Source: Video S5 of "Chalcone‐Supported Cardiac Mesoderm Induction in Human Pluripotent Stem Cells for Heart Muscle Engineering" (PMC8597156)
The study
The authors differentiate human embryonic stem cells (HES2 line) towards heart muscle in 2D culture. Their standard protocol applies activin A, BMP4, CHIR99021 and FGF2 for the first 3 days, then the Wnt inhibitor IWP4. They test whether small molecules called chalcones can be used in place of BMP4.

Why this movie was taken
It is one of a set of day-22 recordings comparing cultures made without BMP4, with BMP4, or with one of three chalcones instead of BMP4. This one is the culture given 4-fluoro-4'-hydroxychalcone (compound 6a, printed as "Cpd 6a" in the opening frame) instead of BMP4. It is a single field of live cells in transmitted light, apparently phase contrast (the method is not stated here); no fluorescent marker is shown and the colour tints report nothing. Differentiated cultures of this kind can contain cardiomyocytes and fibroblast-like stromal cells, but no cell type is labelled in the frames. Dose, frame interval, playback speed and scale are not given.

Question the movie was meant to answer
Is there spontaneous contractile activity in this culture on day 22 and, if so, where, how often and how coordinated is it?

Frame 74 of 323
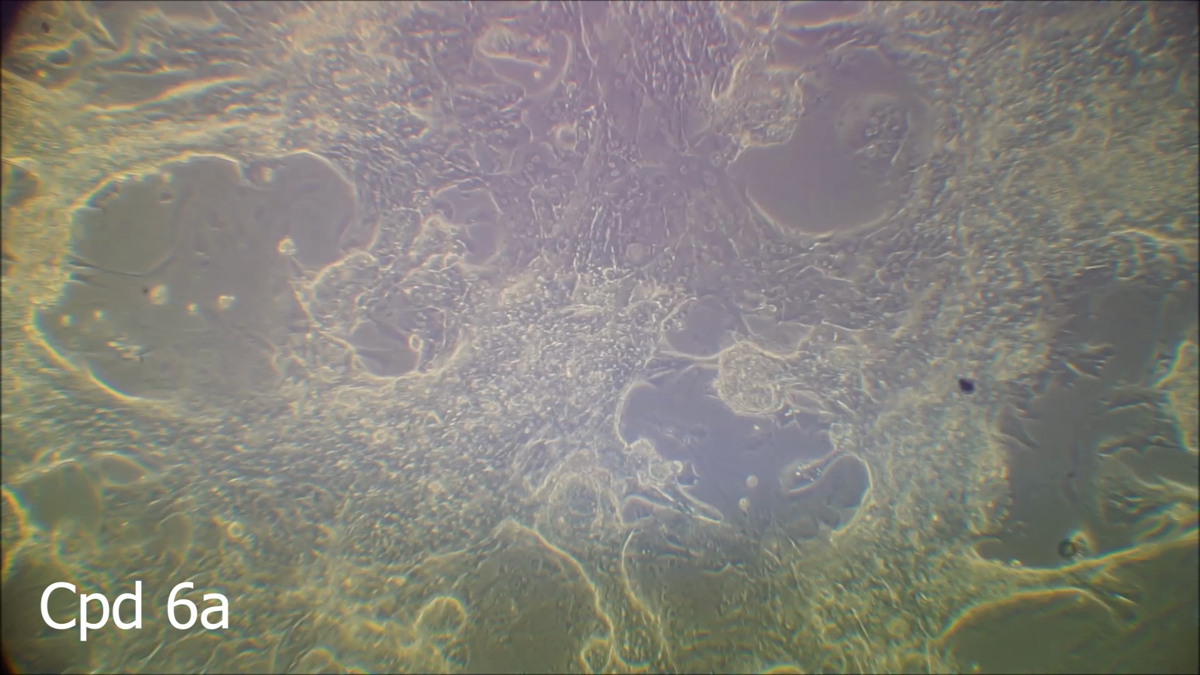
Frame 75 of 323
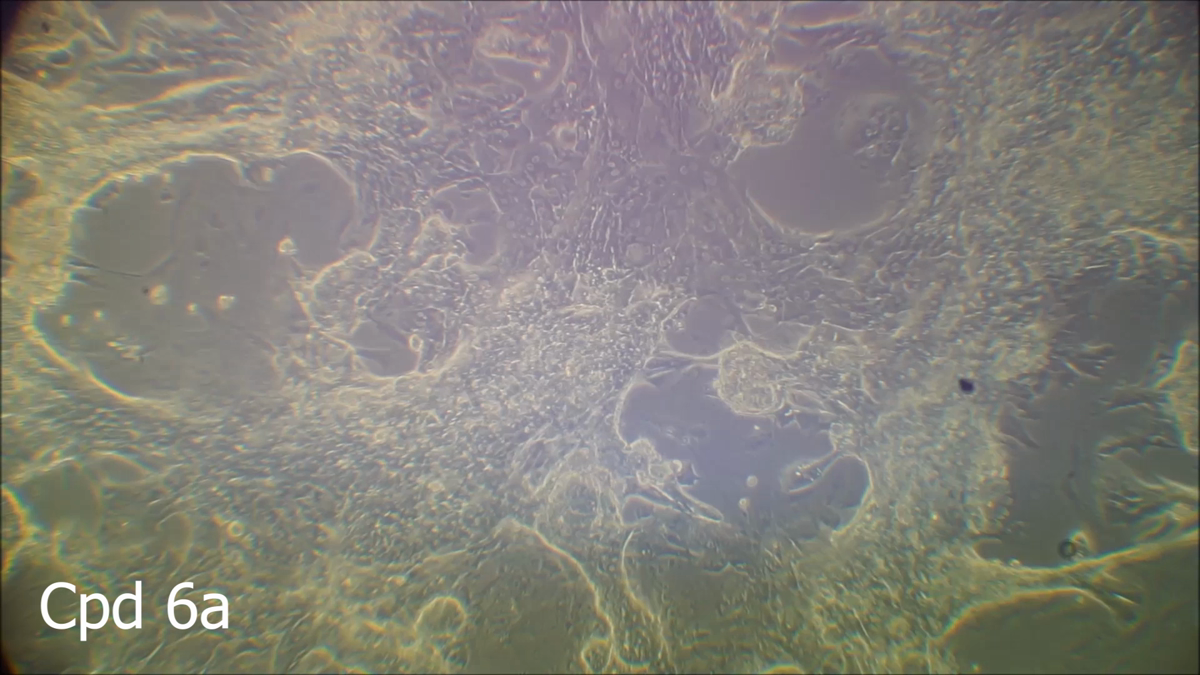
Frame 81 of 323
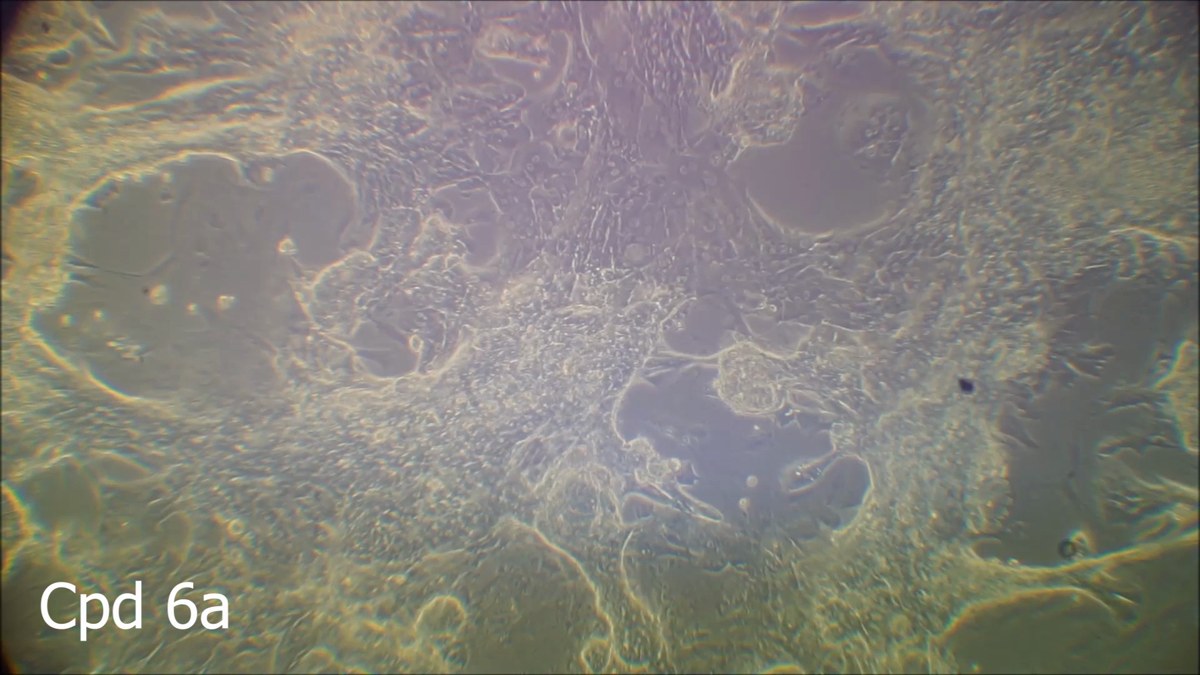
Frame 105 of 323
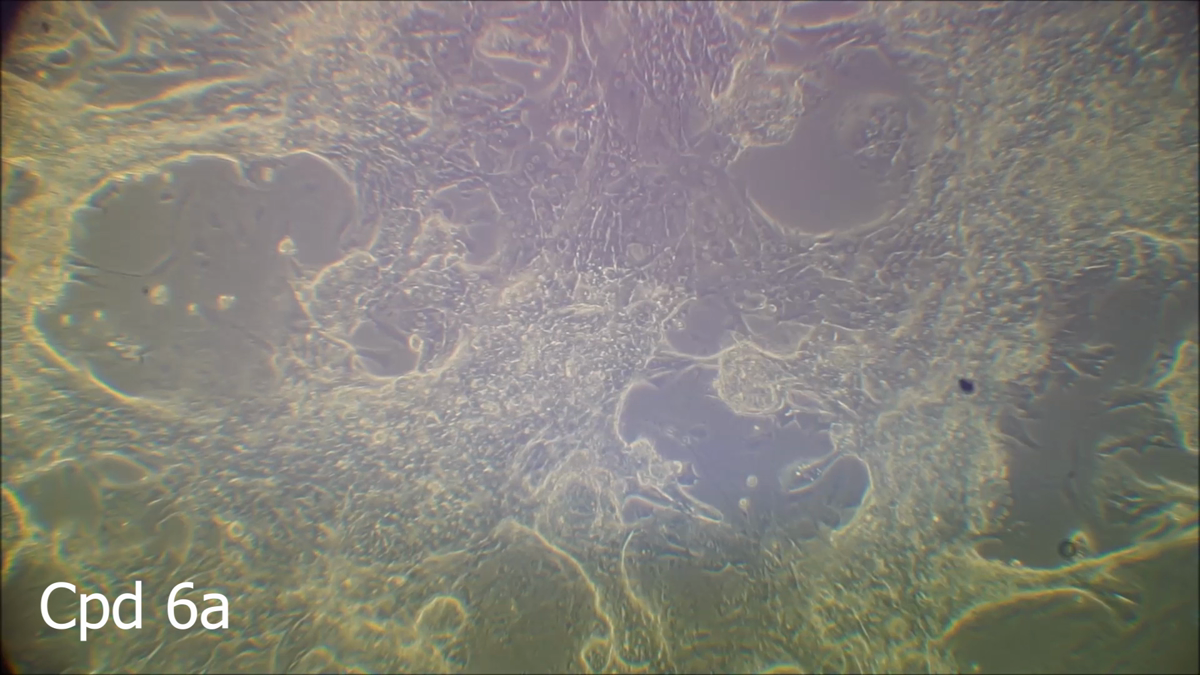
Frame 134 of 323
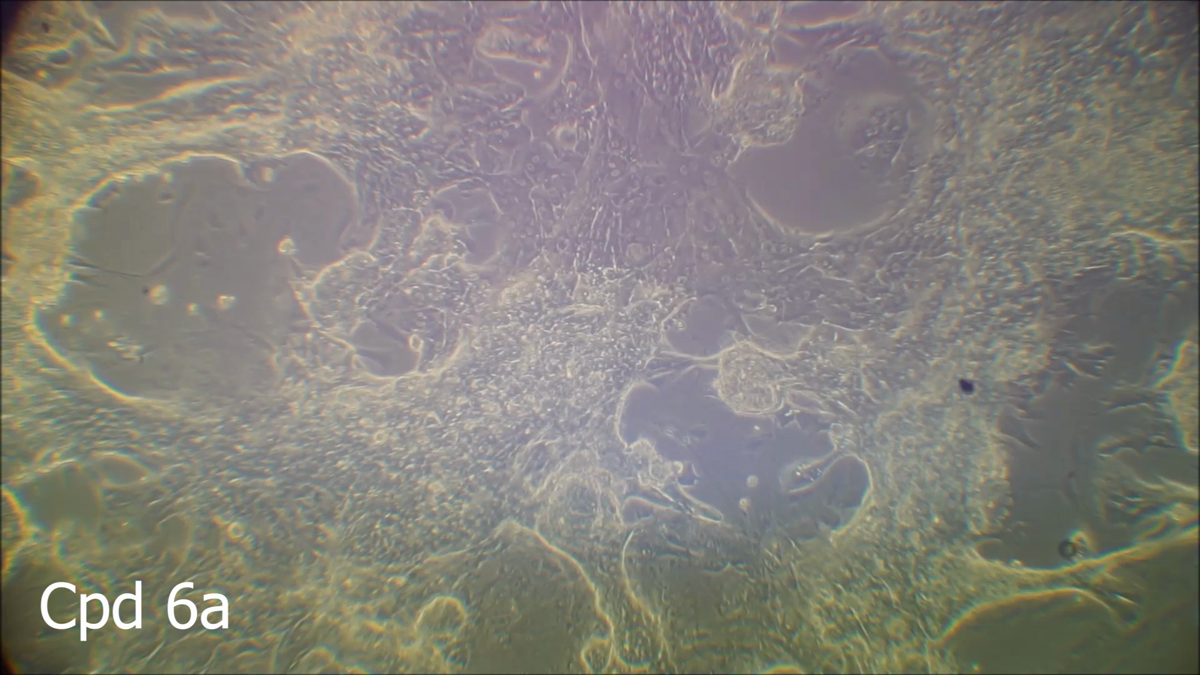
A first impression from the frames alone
Coordinated, regular beating in a culture that received compound 6a and no added BMP4. The frames show contractions starting near frames 75, 154, 231 and 309, with the same regions moving the same way each time while the rounded cells in the large opening stay still. Regular, sheet-wide beating needs enough excitable, connected muscle, not just a few cardiac cells. By inference, cells made with the chalcone can form a functional network. Other work shows that Wnt activation followed by Wnt inhibition can yield cardiomyocytes without added BMP4, so the cells' own BMP or the CHIR99021 step may be doing the work and compound 6a may only support survival or density. The summary reports that the recording made without BMP4 held sparse cells, so survival and fate remain tangled together.

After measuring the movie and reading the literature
Compound 6a culture beats regularly without added BMP4
In the one field filmed, a stem-cell culture given chalcone 6a instead of the growth factor BMP4 beats in a regular rhythm across most of the tissue, which the authors already report; why it beats is not tested by the movie.

What the movie cannot test comes first: it carries no voltage, calcium or cell marker, and each condition has one field. Coupling, cell identity and the reason 6a works lie outside it.

What is seen is firm. In this 6a field, 224 of 266 textured tiles follow a cycle of about 78 frames, with half-rise at 76, 157, 233 and 311 and about 27 frames above half height. The four displacement fields match almost exactly (correlation 0.98-1.00), and 250 of 266 tiles move the same way in every beat. The median shift is only 1.1 px, about 2 px in the central sheet and left margin. Rounded cells in the opening move 0.06-0.14 px. Compression spikes every 30 frames sit beside one half-rise and one half-relaxation but miss the other three half-rises.

This is moving tissue, but not all of it need be contracting. Of 119 interior tiles, 67 shrink and 31 expand in every beat, so some tissue is probably stretched passively. 'Sheet-wide motion' is safer than 'sheet-wide beating'. A similar mixture, with passive stretch suspected, is described in iPSC cardiomyocyte sheets (PMC7511828).

By the same criterion, BMP4 (230/265 tiles) and compound 1 (223/273) beat; 5a contracts in patches (86/263, about two cycles, drifting); no-BMP4 scores 3/263. That last negative is weak: the field is nearly empty, and drift would hide small beats in 4 of 6 cell groups.

The paper already reports the finding: video legend and text, Fig. S5 (about 100% of 6a wells beating), Fig. 4B (about 20% alpha-actinin+ against 3%) and sarcomeres in Fig. 6.

On cause, the evidence is divided. The higher cardiac fraction and number of beating wells support a real 6a effect. Against it, early mesoderm transcripts with 6a lie on no-BMP4 values, its dose curve rises only at the top dose, and about a quarter of no-BMP4 wells beat in the second screen, though none did in the first. No SMAD rise was found at 1 h. Survival alone is less likely: no-BMP4 cultures were counted at about a third of a million cells, more than compound 1, so the bare video field may be unrepresentative; but 6a was not in that count. CHIR-then-IWP protocols without added BMP4 are known (PMC4264033). A permissive background boosted by 6a is my inference; no BMP blockade was done.

The only unreported point is tighter synchrony (lag SD 0.9 frames against 2.9 and 2.4), one field each: a lead, not a property of 6a.

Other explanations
1. Stage or focus motion, about 1%: rounded cells move 0.06-0.14 px while tissue moves about 2 px, and tiles shrink and expand side by side.
2. Compression steps, about 1%: present, but 3 of 4 half-rises miss them and they cannot make a repeatable vector field.
3. A substantial part of the moving area is dragged rather than contracting, about 45%: 31/119 interior tiles expand in every beat. Near-zero lag also fits passive pull. Compatible with the main reading, but narrows 'sheet-wide beating' to 'sheet-wide motion'.
4. 6a only preserves survival or density, about 15%. FOR: bare no-BMP4 field. AGAINST: no-BMP4 day-22 count about 0.33 million against about 0.10 million with compound 1, though alpha-actinin is about 8% against about 40% (Fig. 3B,C, bars read by eye; the compound 1 alpha-actinin bar is not starred). So count alone does not set fate. 6a is not in Fig. 3, so this argument is indirect.
5. CHIR99021 or the cells' own BMP is a permissive background and 6a boosts it, about 50%. FOR: about 25% of no-BMP4 wells beat in screen 2, phospho-SMAD is already present at 1 h without BMP4, transcripts as above. AGAINST: 0% of no-BMP4 wells beat in screen 1, and Fig. 1B shows no MESP1 rise or cardiomyocytes without BMP4. Untested: BMP blockade with 6a.

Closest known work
Nearest: PMC8597156 (source, opened): same movie, same claim. Left as new: only tile-level timing and synchrony.
PMC7511828 (opened in passages): motion vectors of spontaneously beating iPSC cardiomyocyte sheets; contraction starts at several sites, forming a synchronous movement, and the centre may be passively stretched. Same: label-free motion mapping, synchronous motion, likely passive stretch. Differs: purchased cells, electrodes, 150 Hz imaging. So synchrony of this kind is known.
PMC4264033 (opened in passages): CHIR99021 then IWP2, no added BMP4, gives cardiomyocytes in suspension; best at 7.5 uM CHIR. Differs: 3D, no activin, CHIR 1 uM here.
PMC4493626 (opened in passages): BMP4 plus CHIR tuning; no BMP-free arm in the passages seen.
PMC2886114, PMC4582173 (not opened, abstracts only): Wnt and activin/BMP control of hESC mesoderm.

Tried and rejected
Whole-frame differencing: dominated by keyframe spikes. Full-resolution flow: no output; redone at half size. Raw displacement across movies: camera drift dominates the others. Fourier phase, defined modulo half a cycle (SD 3.1% of a cycle in 6a, 9.8% BMP4, 11.1% compound 1): replaced by speed-trace lags without that ambiguity; the gap between movies shrank in frames but stayed. Field-wide PCA of 5a: misled by drift; finer tiles used. Free-period scan gives 82 frames for 6a, coarser than the 78 from onsets. My first draft said rounded cells move under 0.1 px and most tissue about 2 px; corrected to up to 0.14 px and a median of 1.13 px. Absolute rates not compared with Fig. S5: frame rate unknown. Searches found no independent 6a cardiac report.

